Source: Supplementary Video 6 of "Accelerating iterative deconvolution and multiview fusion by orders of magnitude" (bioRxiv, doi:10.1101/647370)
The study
The authors develop computational methods for registering and deconvolving microscope images, including a Wiener-Butterworth (WB) back projector for Richardson-Lucy deconvolution, and test them on samples from single cells to cleared tissue.

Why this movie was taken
It is the test on four-view light-sheet data. A live Jurkat T cell (E6-1, stably expressing EGFP-actin) was plated on a coverslip coated with anti-CD3 antibody, which mimics an antigen-presenting cell, and imaged after spreading. Brightness reports EGFP-actin; bleaching was corrected. Left: perspective 3D view of the WB result (green). Right, in grey: raw data (top), traditional deconvolution (middle) and WB deconvolution (bottom), each as XY (left) and ZY (right) views. Labels give z = 3.7 µm (from the coverslip, per the paper) and x = 19.3 µm, suggesting single slices, although the caption says maximum projections. 30 time points, 15 s apart, 0 to 435 s. Scale bars 5 µm.

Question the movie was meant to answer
How does actin in the cell change over time, and how do the raw and two deconvolved versions compare in what they show?

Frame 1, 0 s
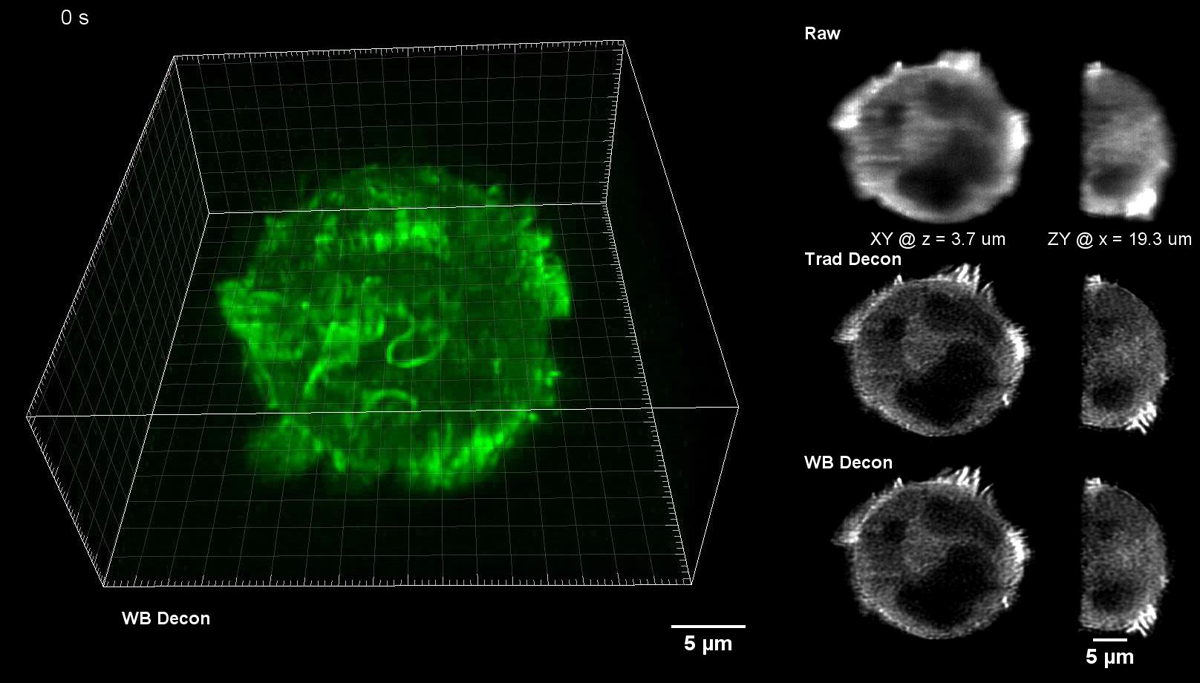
This Jurkat T cell is attached to anti-CD3, which crosslinks its T-cell receptor complexes as an antigen-presenting cell would. In T cells generally, that signal drives Arp2/3- and formin-dependent actin assembly, spreading the contact into a synapse-like interface, while cortical actin and myosin shape the rest of the cell. EGFP-actin reports both filaments and unpolymerised subunits, so bright structures probably mark dense filament arrays and the diffuse haze includes the soluble pool. The experiment asks how this actin is remodelled over about seven minutes after spreading, and whether deconvolution reveals structures the raw data hide.

The cell has already spread: the side view shows a flat base on the coverslip under a domed body. A thin actin cortex encloses dimmer cytoplasm, and the large, lobed dark region is probably the nucleus, which excludes most of the probe. Actin is concentrated in separate patches around the periphery, where both deconvolutions resolve the raw data's bright clumps into bundles of finger-like protrusions, probably microvilli or short filopodia. Across the dome, the membrane carries curved, ribbon-like actin ridges, consistent with dorsal ruffles. The cell therefore still appears to be building protrusions away from its stimulated contact, though one frame cannot show their turnover.

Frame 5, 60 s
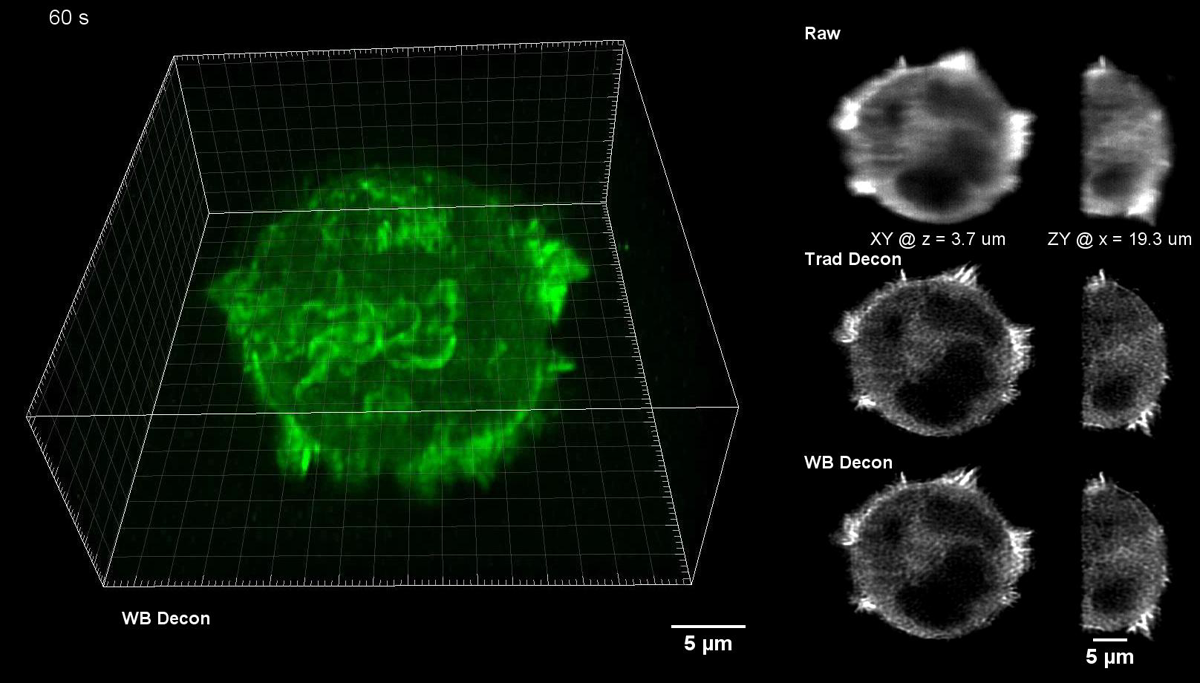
The cell is rebuilding its actin protrusions within a minute while its body holds its shape: the dome and dark nuclear region barely change. On the upper surface, the S-shaped ridge stays recognisable but bends, and its outer end rises into a new hook by 60 s. Beside it, a broad actin-rich fold gives way to thin, wavy ribbons. This continuous reshaping supports dorsal ruffles, probably sustained by Arp2/3-driven branching and cofilin-mediated disassembly, although membrane folding could also move existing filaments.

At the edge, the cell extends one protrusion cluster into a point and lengthens a small neighbouring finger. Elsewhere, a broad, faint lobe narrows and brightens into a compact bundle from about 30 s onward, suggesting retraction or folding that gathers its actin; new assembly could contribute. The same bundle appears in the XY view as a new peripheral patch by 60 s, so it reaches at least 3.7 µm above the coverslip; it is a blurred spot in the raw data, whereas both deconvolutions show fine projections.

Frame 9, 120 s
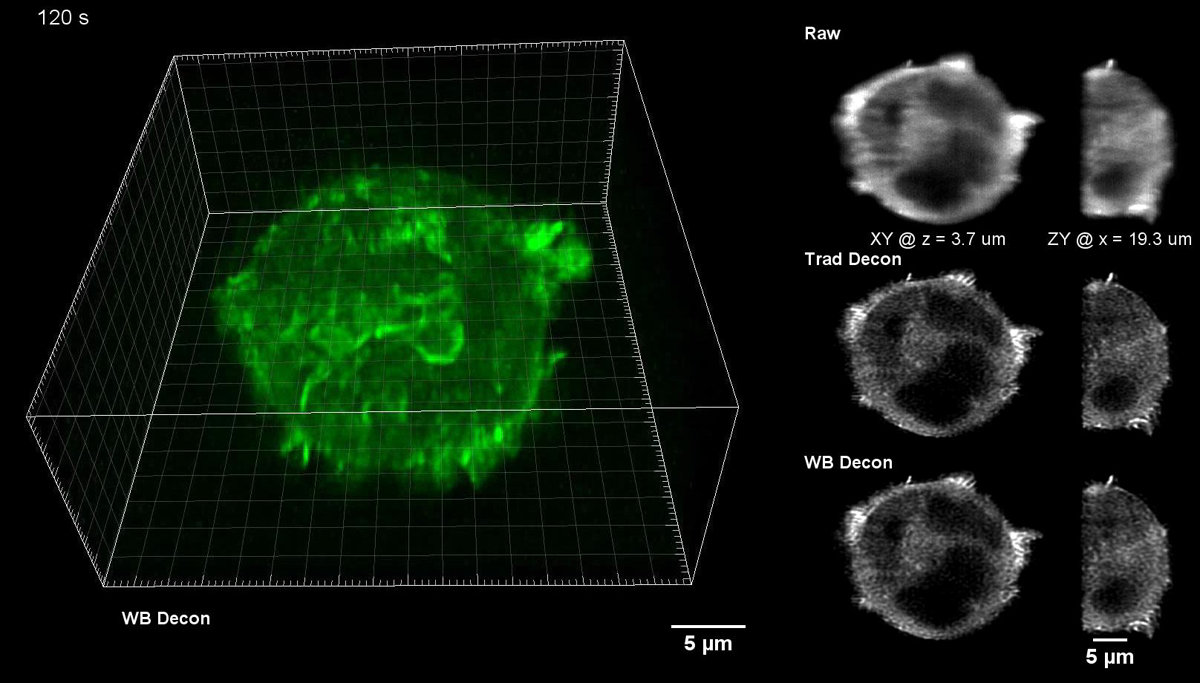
The cell is now pruning and consolidating its protrusions. On the dome, the tangle of thin ruffles breaks up and leaves fewer, more continuous ridges, while the hook curls into a loop about 3 µm across and its upper limb fades. This could be a ruffle folding back on itself, as in early macropinocytic cups elsewhere, but no vesicle forms here. Continued branching along a few ridges, with cofilin-driven disassembly of the rest, would explain the selection.

At the edge, the largest cluster loses its lower limb gradually, while its actin becomes concentrated in two outer knobs that push further outward. A different tuft, on the flank farthest from the viewer, extends a pointed projection in the XY view. The broad actin-rich lobe at the base thins into separate spots. The compact bundle that entered the XY view by 60 s shrinks in that plane by 120 s and splits into thin prongs in the 3D view, so it is being taken apart rather than only leaving the slice. The raw data show these changes as dimming clumps, whereas both deconvolutions still resolve short fingers. The cell body and nuclear region stay steady, so the remodelling is confined to the surface.

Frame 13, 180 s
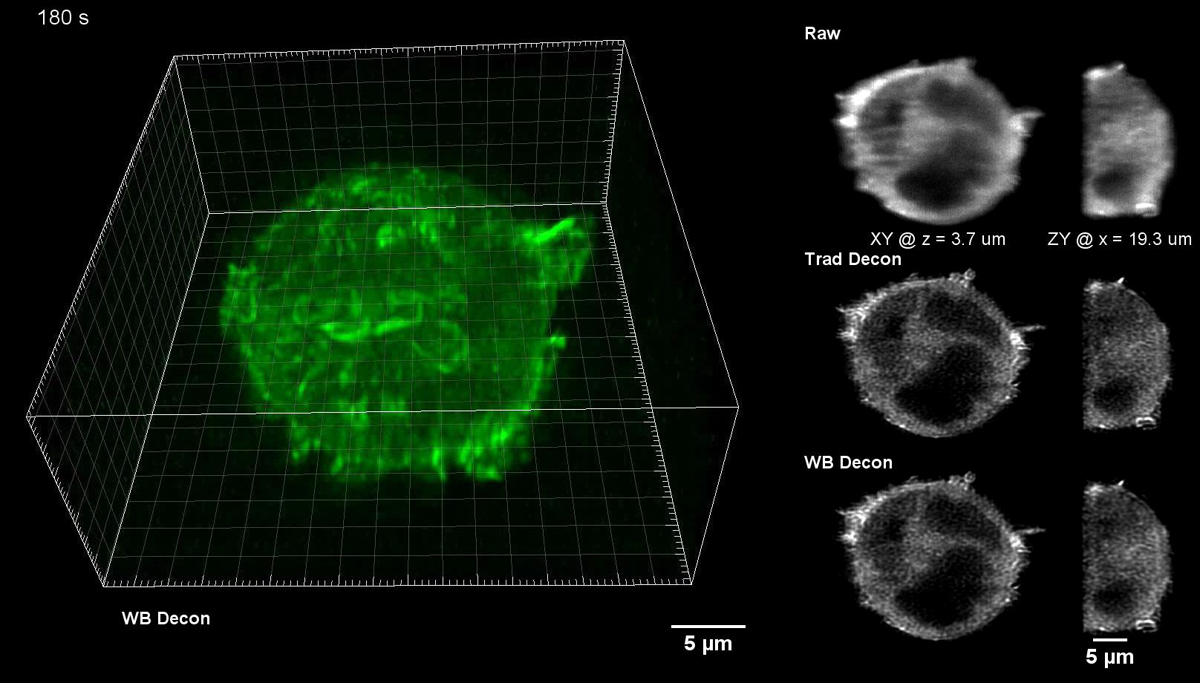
The cell keeps shifting actin between surface structures, dismantling some as it tightens others. On the dome, the loop keeps its outline through 180 s, but its actin signal has by then roughly halved since 120 s, without the loop visibly closing or leaving a vesicle, which weakens the macropinocytic-cup idea. Filament disassembly outpacing assembly probably explains the loss, though the fold may also be flattening into the membrane. Next to it, the cell opens a smaller loop at 135 s and narrows it into a bright, slit-like pair of ridges aligned with the persistent central ridge, perhaps as two ruffle walls draw together.

At the edge, the largest cluster becomes more polarised: its upper knob sharpens into a straight rod while the lower lobe dims, consistent with filament bundling, although a sheet turning edge-on could look similar. The small neighbouring finger shortens into a knob. In XY, the far-flank tuft gives way to one slender spike. In ZY, projections high on one flank, about 7 to 10 µm above the coverslip, curl into a ring-like fold, and the 3D view shows a small loop there, so the free upper surface is forming cups away from the stimulated contact. Raw data blur these forms; both deconvolutions separate them.

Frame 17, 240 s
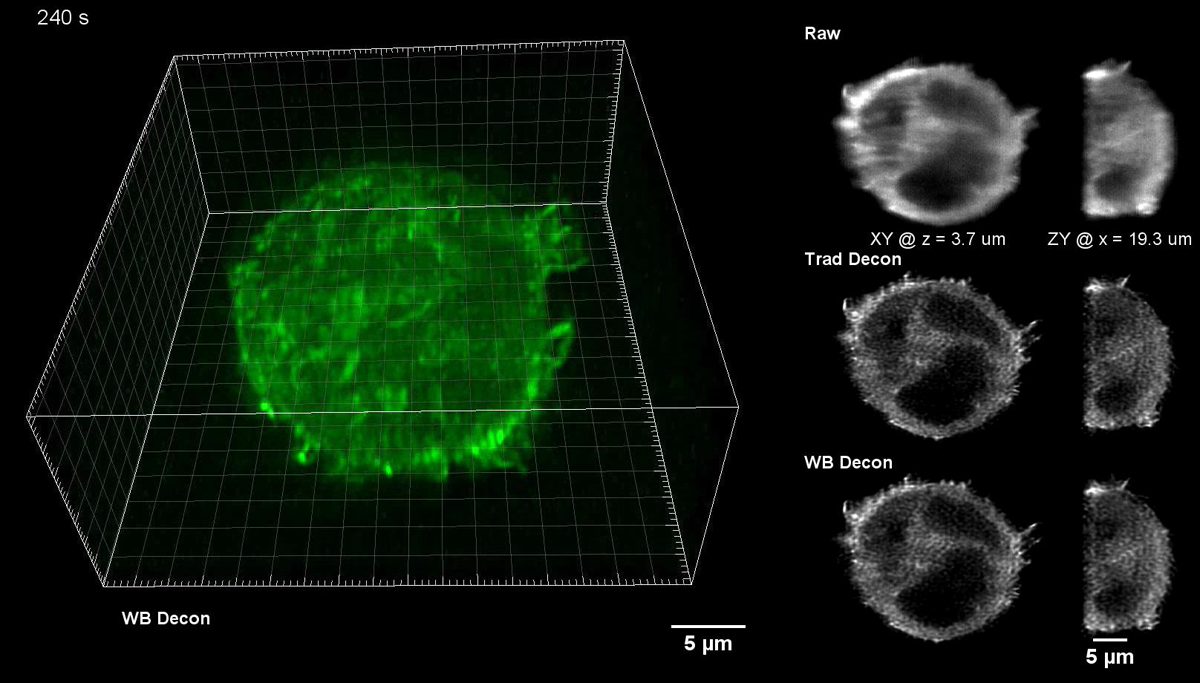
The cell is now dismantling most of its dorsal ruffles while it keeps remaking its edge protrusions. The slit-like ridge pair thins to one hooked ridge by 210 s and is almost gone by 240 s, and the large loop, a faint outline at 195 s, is lost too, leaving a smoother, speckled dome with a few short ridges. Because bleaching was corrected, this probably reflects disassembly outpacing branching, returning subunits to the cortex and cytoplasm, though flattening of the folds would look similar.

At the edge, the largest cluster's rod dims from 210 s and gives way to several splayed fingers by 240 s. It was therefore not a lasting bundle, and may have been a ribbed sheet seen edge-on. The neighbouring knob regrows into a narrow loop. In XY, both deconvolutions resolve several short spikes where one stood, which the raw data merge into a spur; in ZY, the ring-like fold on the upper flank breaks into fragments by 240 s.

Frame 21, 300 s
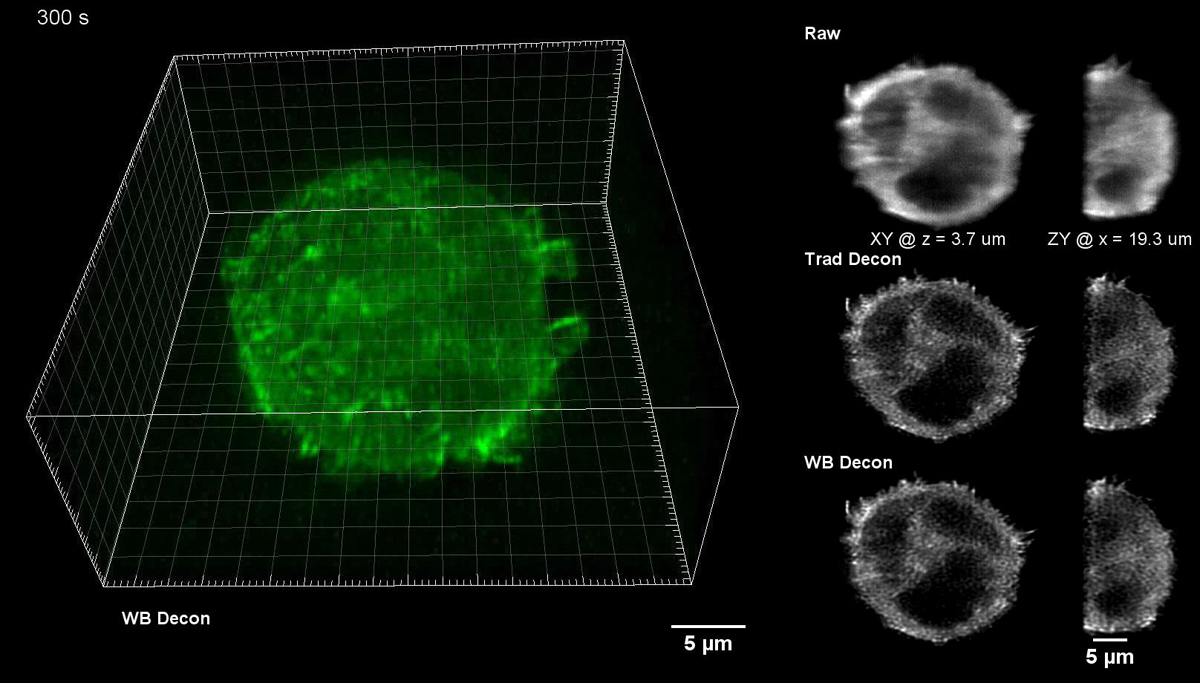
The cell continues to smooth its dorsal surface, and the actin it still arranges into ridges there does not last. A patchy band of actin toward the far side joins into a curved ridge about 4 µm long at 255 s, breaks into spots by 270 s and is gone by 285 s. The band was already there before, so this looks like the last rearrangement of an old structure rather than clear new assembly. The rendering looks through the cell, and the band overlies the far-flank tuft seen in XY, so the ridge may sit on that flank instead of the crest. One small actin focus, bright from 285 s, persists.

At the edge, the largest cluster draws its splayed fingers into a short, square-ended flap with one actin-rich margin. The neighbouring loop pushes outward and widens into a similar form, a bright rod bordering a fainter sheet. This supports the ribbed-sheet reading: probably bundled filaments stiffening a thin lamella. Along the base, the row of bright spots dims into faint streaks, leaving one dense focus with a thin finger. In XY, several spikes reduce to mainly one slender spike, which both deconvolutions resolve but the raw data show only as a blunt bump.

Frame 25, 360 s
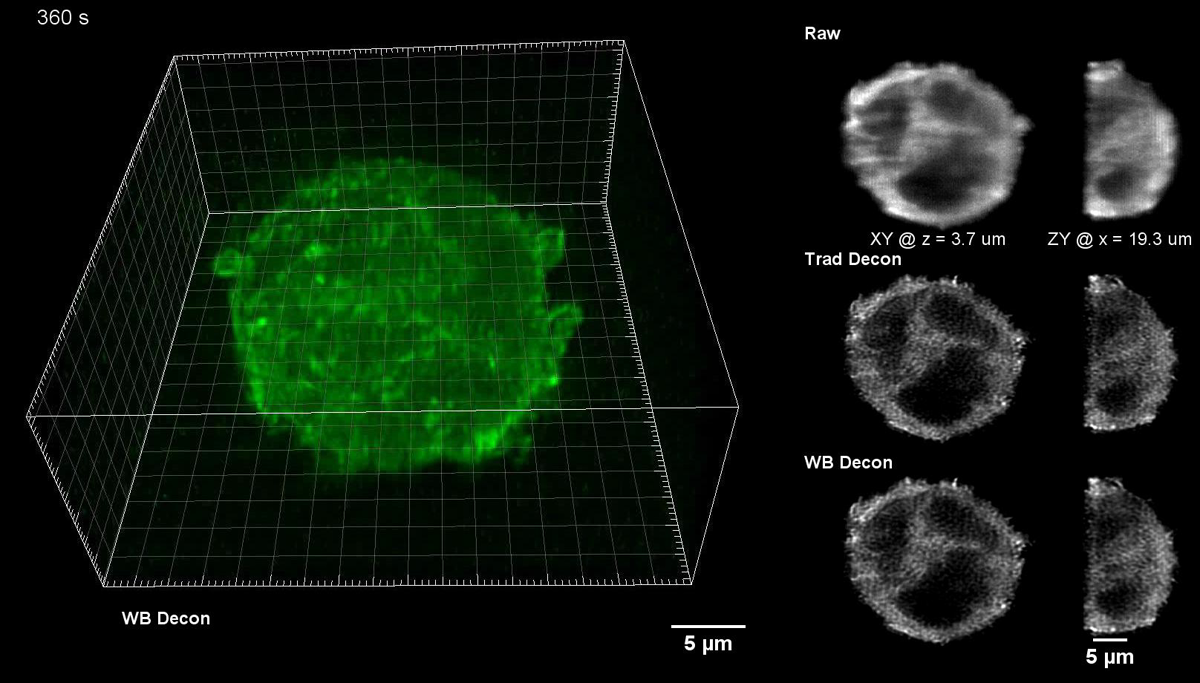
The cell is now curving its edge protrusions into round, hollow forms, while its spikes shorten or disappear. The square-ended flap becomes actin-rimmed all round by 315 s, rounds up, then narrows. On the opposite edge, a small projection swells from about 330 s into a closed-looking ring about 2 µm across by 360 s. These could be thin lamellae curling into cups, with filaments concentrated at the rim. Small blebs rebuilding an actin cortex would look similar, but the flap's origin in splayed fingers favours curling, at least there. The neighbouring rod-edged sheet stays until 330 s, then its rod dims and leaves a fainter loop, so even this bundled margin is temporary.

On the dome and its flank, compact actin foci outlast the ridges: the earlier focus remains, and others bright from 315 s are still there at 360 s, so point-like assembly or clustering can be sustained. Inside the cell, one of the three low-actin compartments in XY enlarges, from roughly 20 to 30 µm² over this minute, so the interior is rearranging too. Near the base, the cell loses several spots and fingers. In XY, the slender spike is gone from this plane by 360 s; in ZY, upright basal spikes give way to a curved fold, clearest after deconvolution.

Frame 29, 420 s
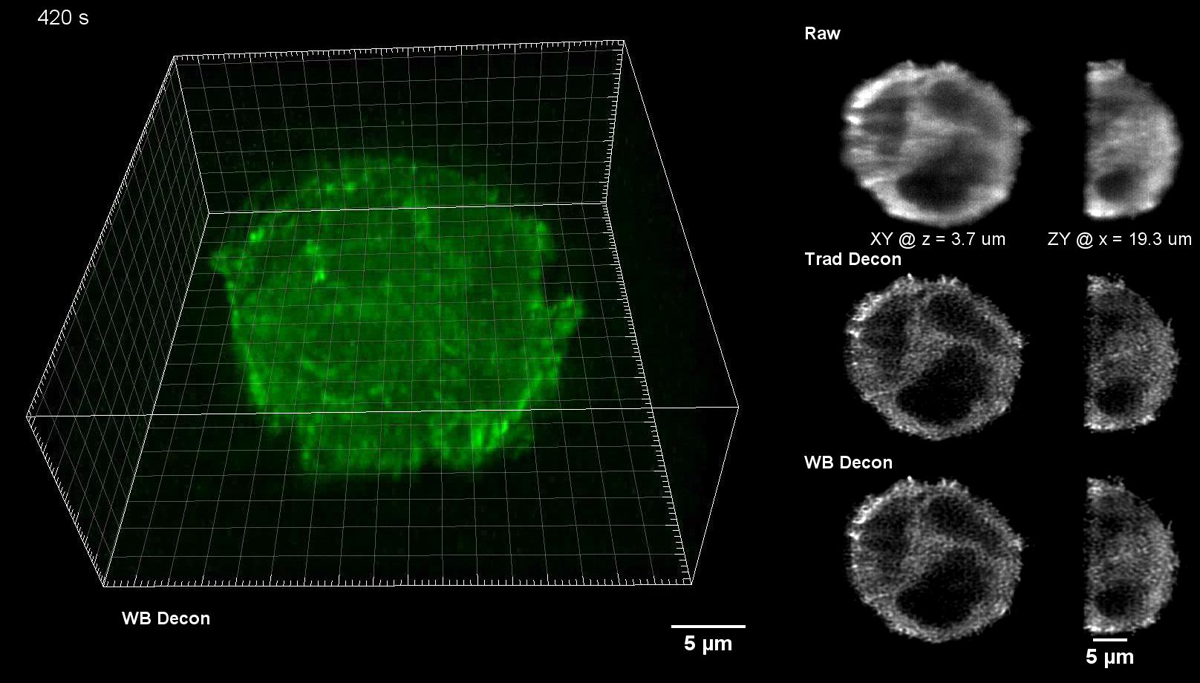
The cell is dismantling its hollow edge forms and smoothing its dome, while actin stays concentrated near the base. The ring stays open through 375 s, turns angular by 390 s and by 420 s is a dim, largely filled projection, with no vesicle seen leaving it. Its tip still reaches as far out as at 360 s. Blebs in other cells are drawn back over 1 to 2 min as their new cortex contracts (PMC4632591); here the rim loses actin without the tip retreating, which fits filament loss from a curled lamella better, although one cell cannot exclude a stalled bleb. The former flap does shorten, losing its hollow centre and ending as a stub, but the neighbouring loop persists, extending slightly before it broadens.

On the dome, most short ridges disappear between 375 and 390 s, yet two adjacent foci last the full minute, so these sites outlive the ridges. By 420 s a faint streak is forming low on the dome. Near the base, one dense focus spreads into parallel stripes, probably finger-like bundles. The XY view supports this: the edge in the same place gains sharper spikes, which both deconvolutions separate and the raw data merge.

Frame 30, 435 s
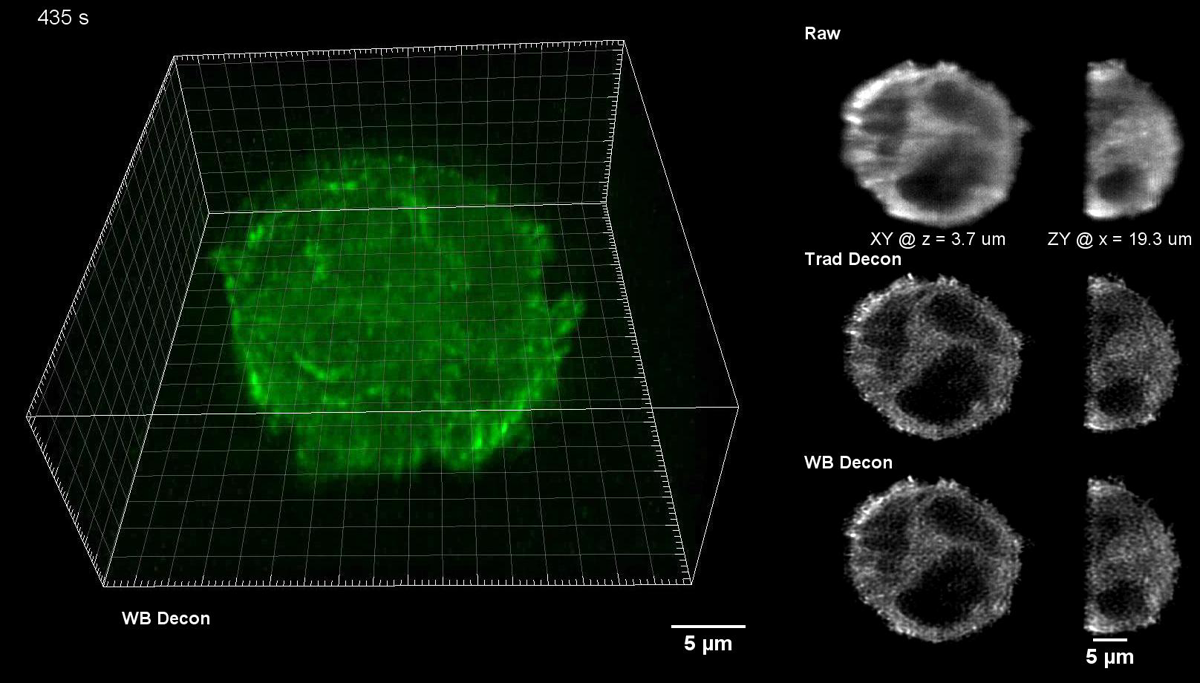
The cell strengthens a ridge on its dome in the last 15 s, so the smoothing of its upper surface is not a lasting shutdown. The faint streak present low on the dome at 420 s becomes a bright curved ridge about 3 to 4 µm long, and scattered spots higher up give way to a more continuous arc. The two adjacent foci dim and blur. The cell probably recycles subunits from fading structures into new Arp2/3-branched ridges, though a growing membrane fold could look similar.

At the edge, the broadened loop and the basal finger-like stripes persist. In XY, the cell loses some of its sharp edge spikes while one elsewhere becomes more distinct; both deconvolutions show this, whereas the raw data barely change. The two agree closely here, which is consistent with these fine projections being real. The low-actin compartments and body outline do not visibly change in this step, so the rapid remodelling is again at the surface.

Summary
On anti-CD3, the Jurkat cell remodels its surface actin while staying attached by a flat base about 22 µm wide. In T cells generally, receptor signalling drives Arp2/3- and formin-dependent assembly, with cofilin recycling filaments (PMC12185546); none of these was labelled here. At 0 s the cell carries curved dorsal ridges and dense peripheral clusters of fingers. By 120 s it has consolidated ridges on the dome, one curling into a loop, and by 240 s most of these are gone. Small actin foci then persist for a minute or more, and a new ridge strengthens between 420 and 435 s. At the edge, the cell converts its largest cluster into splayed fingers (240 s), then a flap that becomes a hollow, rimmed form (about 315 s), then a stub (420 s). A separate ring forms by 360 s and loses its opening by 420 s without drawing back. Body size changes little: the section at 3.7 µm shrinks by about 5%, and the dome stays near 13 µm tall. The low-actin compartments inside are slowly rearranged.

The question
The movie partly answers it. It clearly shows actin shifting from prominent ridges and clusters (0 and 120 s) to a smoother, speckled surface with smaller protrusions (240 and 360 s), with some ridge building resuming by 435 s. It cannot separate filament turnover from membrane folding, and movement out of the slice limits the XY and ZY views. Both deconvolutions resolve fingers that the raw data blur into clumps, best seen in XY at 0, 120 and 240 s and in ZY at 0 s; their fine-scale contrast in XY is about three times that of the raw data. I see no consistent structural difference between traditional and WB results, which are nearly identical in XY (correlation about 0.98). Their agreement is reassuring but not independent proof, because both start from the same raw data. Processing speed is not shown.

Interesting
First, the cell reorganises its interior: one low-actin compartment in XY doubles from about 15 to 31 µm² by 360 s, mostly after about 200 s, while the largest shrinks from about 106 to 93 µm². Their combined area, with the third compartment, stays nearly constant. That suits a lobed nucleus turning or shifting through the slice better than a vacuole swelling, but a single plane cannot settle it; DNA, nuclear-envelope and vacuole markers would.

Second, the cell loses large ridges and clusters while keeping short spikes. This could be declining Arp2/3 activity after stimulation, or light stress. I am moderately sure of the trend, in one cell. Unstimulated controls, lower light doses and acute CK-666 treatment would test it.

Third, hollow edge forms arise and lose their openings within one to two minutes, as either curled lamellae or blebs. The flap grew out of splayed fingers and the ring dimmed without its tip retreating, so I lean towards lamellae, without certainty. A membrane marker with a myosin light-chain reporter, imaged faster, would show whether membrane swells before actin arrives; blebbistatin should suppress blebs more than lamellae.

